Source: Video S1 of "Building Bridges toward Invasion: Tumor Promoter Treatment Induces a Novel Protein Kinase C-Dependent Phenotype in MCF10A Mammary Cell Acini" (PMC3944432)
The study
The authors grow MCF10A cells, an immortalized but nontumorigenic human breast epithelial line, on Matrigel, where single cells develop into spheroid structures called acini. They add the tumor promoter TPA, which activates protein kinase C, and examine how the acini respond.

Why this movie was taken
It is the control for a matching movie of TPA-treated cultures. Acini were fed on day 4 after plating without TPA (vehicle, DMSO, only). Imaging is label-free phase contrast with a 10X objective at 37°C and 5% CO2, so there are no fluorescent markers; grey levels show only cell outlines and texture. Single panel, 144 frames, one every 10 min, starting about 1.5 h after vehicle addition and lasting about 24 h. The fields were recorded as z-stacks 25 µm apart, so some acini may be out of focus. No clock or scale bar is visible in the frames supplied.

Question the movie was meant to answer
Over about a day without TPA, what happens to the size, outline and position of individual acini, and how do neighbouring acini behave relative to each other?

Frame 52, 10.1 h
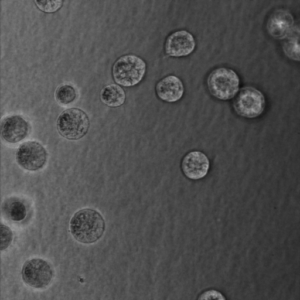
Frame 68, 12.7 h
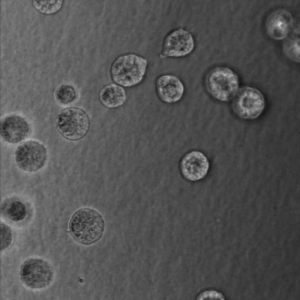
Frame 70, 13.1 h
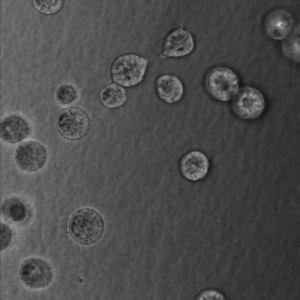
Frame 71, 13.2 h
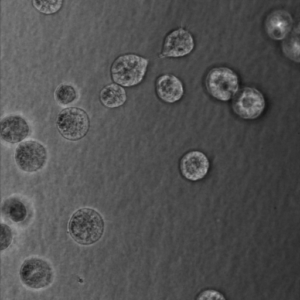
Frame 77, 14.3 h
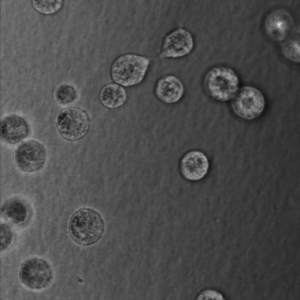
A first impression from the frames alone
A hair-thin line comes before both facing points and later thickens into a strand. Frames: a faint line is in the gap from about 8 h. The topmost acinus forms a corner on it from about 9.1 h, the large one forms a peak by about 11.4-12.7 h, and a clear strand is present by 15.3 h. Known from other work: epithelial cells can align matrix fibers and respond to them. Inference: an early, very thin connection may set the direction of protrusion in both acini without TPA. Whether it is a cell extension or matrix is unresolved.

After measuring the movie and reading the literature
A fine thread precedes one control bridge
In one pair of untreated breast-cell spheres, a very fine thread grew from a sphere that was already bulging toward its neighbour, and the neighbour's clear point came about three hours later; the paper already prints this same pair as its rare example of a protrusion without the drug.

The claim that a line comes before both points fails for one of the two acini, and its 8 h start is not secure. Whether the line steers the points, and whether it is cell or matrix, cannot be tested here: there is no label, no cutting, and only one such pair without TPA.

The line itself is real. In the quarter of the gap next to the top acinus, line signal passes all 400 cell-free spots from frame 40. But just outside the same acinus, other bearings change as much up to frame 46; the gap bearing stands out only from frame 50, 9.7 h, at 0.079 against 0.042. The next quarter follows at frames 54-56. The half by the large acinus never passes the noise level up to frame 60. A drawn test line is recovered about equally in all quarters, so a line that bright would have been found there, while a fainter one would be missed. By eye a fainter continuation is visible. Among five gaps measured, only this one shows growth of this size.

The top acinus already has a facing corner of about 2 px in frames 32-37, before the line, and about 4 px in frames 50-55. The large acinus has a weak facing bulge early on, but its clear peak of 4.3 px comes in frames 68-73, about 3 h after the line is secure. So the line precedes one clear point of two, and neither first bulge.

One-sided growth, a beaded stub, a cone and then a strand by frames 80-84 fit a cell protrusion better than a matrix fibre. The same acinus also grows fine spikes elsewhere. With TPA, 2 of 4 pairs show a thread or stub before the partner's peak; one shows a partner bump first and one shows no earlier thread. In the best of these the partner's outline had begun to deviate beside the contact point before crossing.

The source prints this exact pair in Fig. 4D, as a rare protrusion toward a neighbouring control acinus by 13.5 h without clustering. It reports that TPA bridges begin as actin-containing protrusions, and shows tiny actin protrusions on controls in Fig. 6A. PMC8394122 reports microspikes as precursors of longer protrusions in MCF10A acini. What is left is a timing detail from one pair: an ordinary protrusion-led bridge caught a few hours early.

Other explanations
1. Matrix strand pulled straight between the acini (about 0.2). For: both acini bulge weakly toward the gap before f50, the gel drifts, and a line under about 0.03-0.05 on the far side would be missed. Against: one-sided growth, beaded tip; published work saw no strong fibre alignment around acini in 50% Matrigel (PMC3972096).
2. Two separate protrusions that meet, with no steering by the thread (about 0.4; compatible with the best explanation). For: the large acinus's facing bulge in f14-19; top-acinus spikes in other directions; 2 of 4 TPA pairs do not show thread first. Against: the large acinus's clear peak comes after the thread and at its bearing.
3. Ripple, drift or edge-halo change (about 0.05 from f50; about 0.4 for f40-46 alone). For: other bearings change as much up to f46. Against: steady growth past all cell-free spots.
4. Remnant of an earlier link (under 0.05): none seen in f1-35.

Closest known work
Nearest: PMC3944432 (source, opened): same movie and pair; protrusion in the control, and protrusion-then-bridge for TPA. Left as new: only the timing of a faint thread in 1 control pair (secure from 9.7 h) relative to the two points.
PMC8394122 (opened): actin microspikes are precursors of longer protrusions in MCF10A acini; differs: basement-membrane piercing under stiff substrate and EGF, no bridge between acini.
PMC3972096 (opened): MCF10A in collagen/Matrigel, protrusions and fibre alignment, neighbours tending to join in duct-forming gels; differs: grown from single cells, no thread between acini in passages read.
PMC9563482 (opened): stiffness-driven protrusions; no neighbour bridge in passages read.
PMC8070162, PMC12849879: search openings only. Papers on long-range pulling between acini along collagen are recalled only; searches did not return them.

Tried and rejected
Subtracting an f1-24 median: unusable because the gel drifts and its texture decorrelates. Threshold outlines failed in nearly all frames, replaced by a steepest-edge circle fit; single-frame fits jump at the small neighbour (about 230 degrees), so six-frame means are used; the f2-13 values of the large acinus and the f74-79 values of the top acinus are unreliable. My first onset of f40 against cell-free spots was withdrawn after the edge-matched test. In the TPA movie the partner in the best-measured pair already deviates by 1.3-3.0 px at 57-61 degrees, beside the contact direction, in f71-77, before the stub has clearly crossed, so that pair is only partly clean. Cutting the thread or labelling cell and matrix cannot be done on this movie.

